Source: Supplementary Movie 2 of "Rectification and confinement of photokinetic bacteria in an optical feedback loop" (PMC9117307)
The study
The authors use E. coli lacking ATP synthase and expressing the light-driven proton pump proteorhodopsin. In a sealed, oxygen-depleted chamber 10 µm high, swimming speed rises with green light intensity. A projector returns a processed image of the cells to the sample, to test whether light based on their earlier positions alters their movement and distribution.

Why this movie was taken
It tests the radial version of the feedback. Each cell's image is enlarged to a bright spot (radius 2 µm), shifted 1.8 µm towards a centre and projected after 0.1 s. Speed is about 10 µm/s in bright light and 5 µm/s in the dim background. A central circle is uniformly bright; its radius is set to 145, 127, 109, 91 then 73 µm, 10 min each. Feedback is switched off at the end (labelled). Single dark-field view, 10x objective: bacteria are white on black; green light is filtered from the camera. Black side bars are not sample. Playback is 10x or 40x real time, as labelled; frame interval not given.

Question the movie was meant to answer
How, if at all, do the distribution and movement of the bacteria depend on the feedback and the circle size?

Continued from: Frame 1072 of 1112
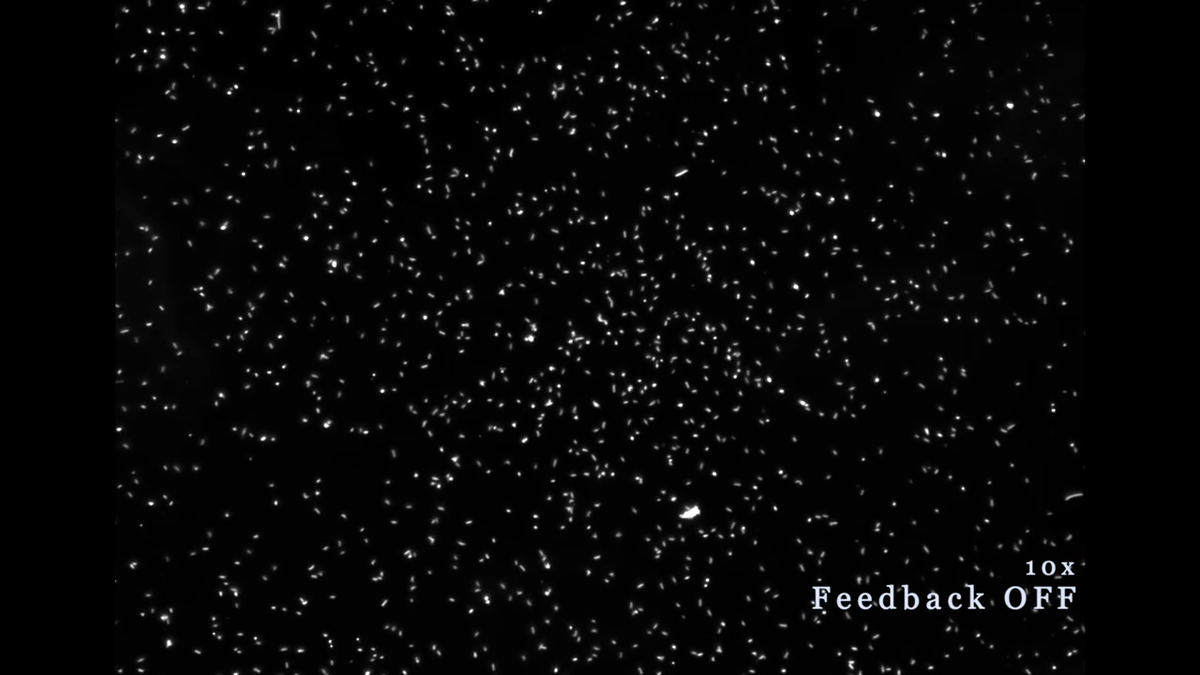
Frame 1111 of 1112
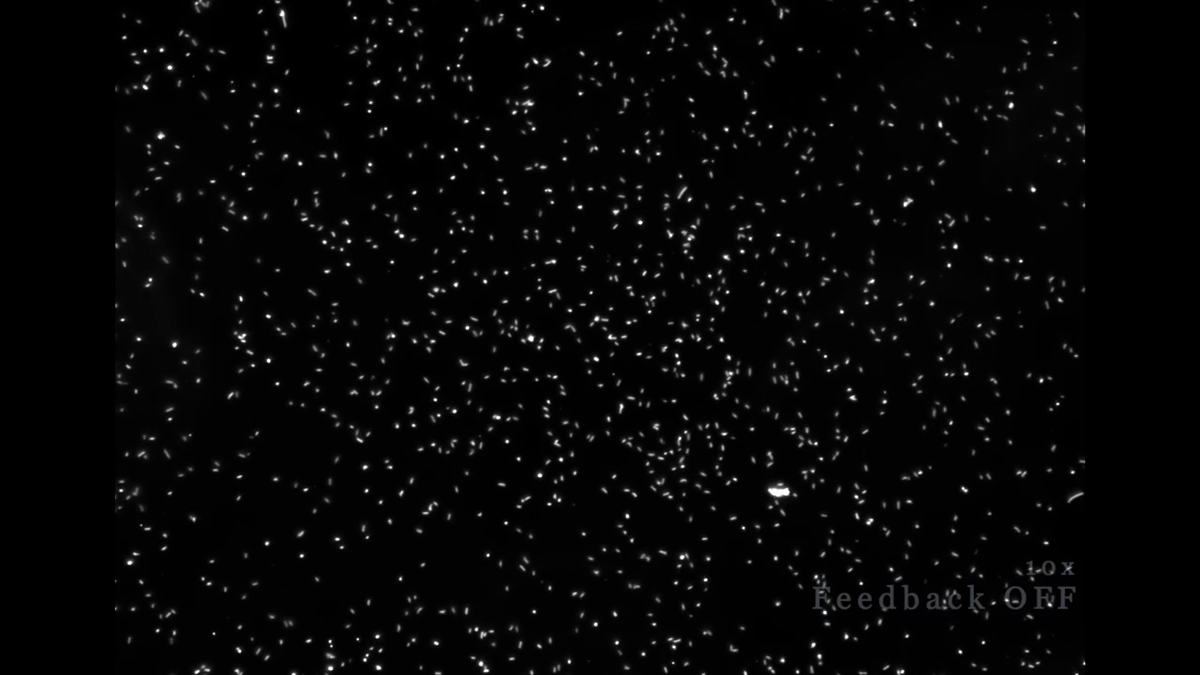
The bacteria continue mixing toward an even spread, but over these last 13 s or so little changes: the middle remains nearly twice as crowded as the outskirts, in a patchy surplus, and no edge or focus re-forms. Single cells still rearrange completely with mixed headings, while a stuck cell left of centre stays put. The levelling slows as the density difference shrinks, as expected if reorientation makes the swimmers spread much like diffusing particles.

The aggregate moves steadily sideways and slightly outward, roughly 60–70 µm at about 5 µm/s, holding its course even as its body rotates. Its flagella probably give a net push, although gentle flow remains possible. It ends about 155 µm from the centre, well short of its longest excursions under feedback, so its confinement stays unproven.

Across the movie, cells gathered while feedback ran, the disc shrank stepwise with the circle while staying larger than it, and disc and drift were lost after switch-off. Feedback therefore sets where swimmers collect, probably through heading-dependent speed; individual tracks would be needed to show that directly.

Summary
These E. coli swim on proton motive force that proteorhodopsin supplies from green light, so light sets their speed. Projecting each cell's delayed image shifted toward a centre probably makes inward runs fast and outward runs slow. With reorientation, this gives net inward drift.

Cells begin evenly scattered (frame 1). Within about 30 s of feedback starting, a band of cells outlines the rim; the middle then fills, giving a nearly flat disc within minutes. Early inflow corresponds to a drift of about 1 µm/s. Taking each setting as 10 min, about 178 frames, the circle shrinks near frames 180, 358, 537 and 717, about 10, 20, 30 and 40 min. Each time the disc's rim moves inward by about 12–15 µm, mostly within 20–30 s, at about 0.5–0.7 µm/s. Steady states follow, in which cells keep exchanging places with mixed headings and no central focus.

After switch-off, at about 50 min (just before frame 904), outward swimmers leave. The rim loosens within 3 s and most of the excess disperses in the first half minute, but after about 70 s the middle is still nearly twice as crowded as the outskirts. The bacteria are therefore still motile, and their gathering needs continued feedback.

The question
The bacteria's distribution clearly depends on feedback: they start even, collect in a disc while it runs (frames 25–892) and disperse when it stops (frames 904–1111). Circle size sets the disc: it contracts after each reduction (frames 190, 364, 547, 724), and cells spread evenly inside rather than peaking at its middle. The disc is always larger than the circle, and increasingly so: its half-density radius is about 167, 152, 137, 122 and 109 µm for circles of 145, 127, 109, 91 and 73 µm (distances assume this view spans the same field as the paper's first movie).

For movement, the answer is partial. Population-level inward drift and its loss after switch-off are visible, but individual speeds by heading are not. Fast inward and slow outward runs remain the best-supported inference. There is one run, without replicates or a shift-free feedback control.

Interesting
First, the disc shrinks less than the circle: its radius falls by about a third over the four steps, against half for the circle, and its edge softens. Crowded neighbours may light each other's outward runs, weakening the bias. Confidence in the mismatch is moderate, in the cause low. Varying cell density and spot radius would test it.

Second, a bright aggregate repeatedly re-enters the disc, even after straying to the field's border about 240 µm from the centre (near frame 601), and moves much too fast for diffusion. Attached cells may share enough thrust to respond weakly to feedback. Self-propulsion is likely but confinement uncertain; identity between samples is also assumed. Tracking many clusters with feedback on and off, alongside passive beads, would separate feedback from chance and flow.

Third, after release the leading cells advance at nearly swimming speed, yet a central surplus lingers. Typical displacements double between half a second and one second but grow only about half as far again by two, so many cells seem to turn every second or two and then spread like diffusing particles; some may also swim slowly. Confidence is moderate for the turning, low for the exact rate; single-cell tracking, including a smooth-swimming mutant, would test this.

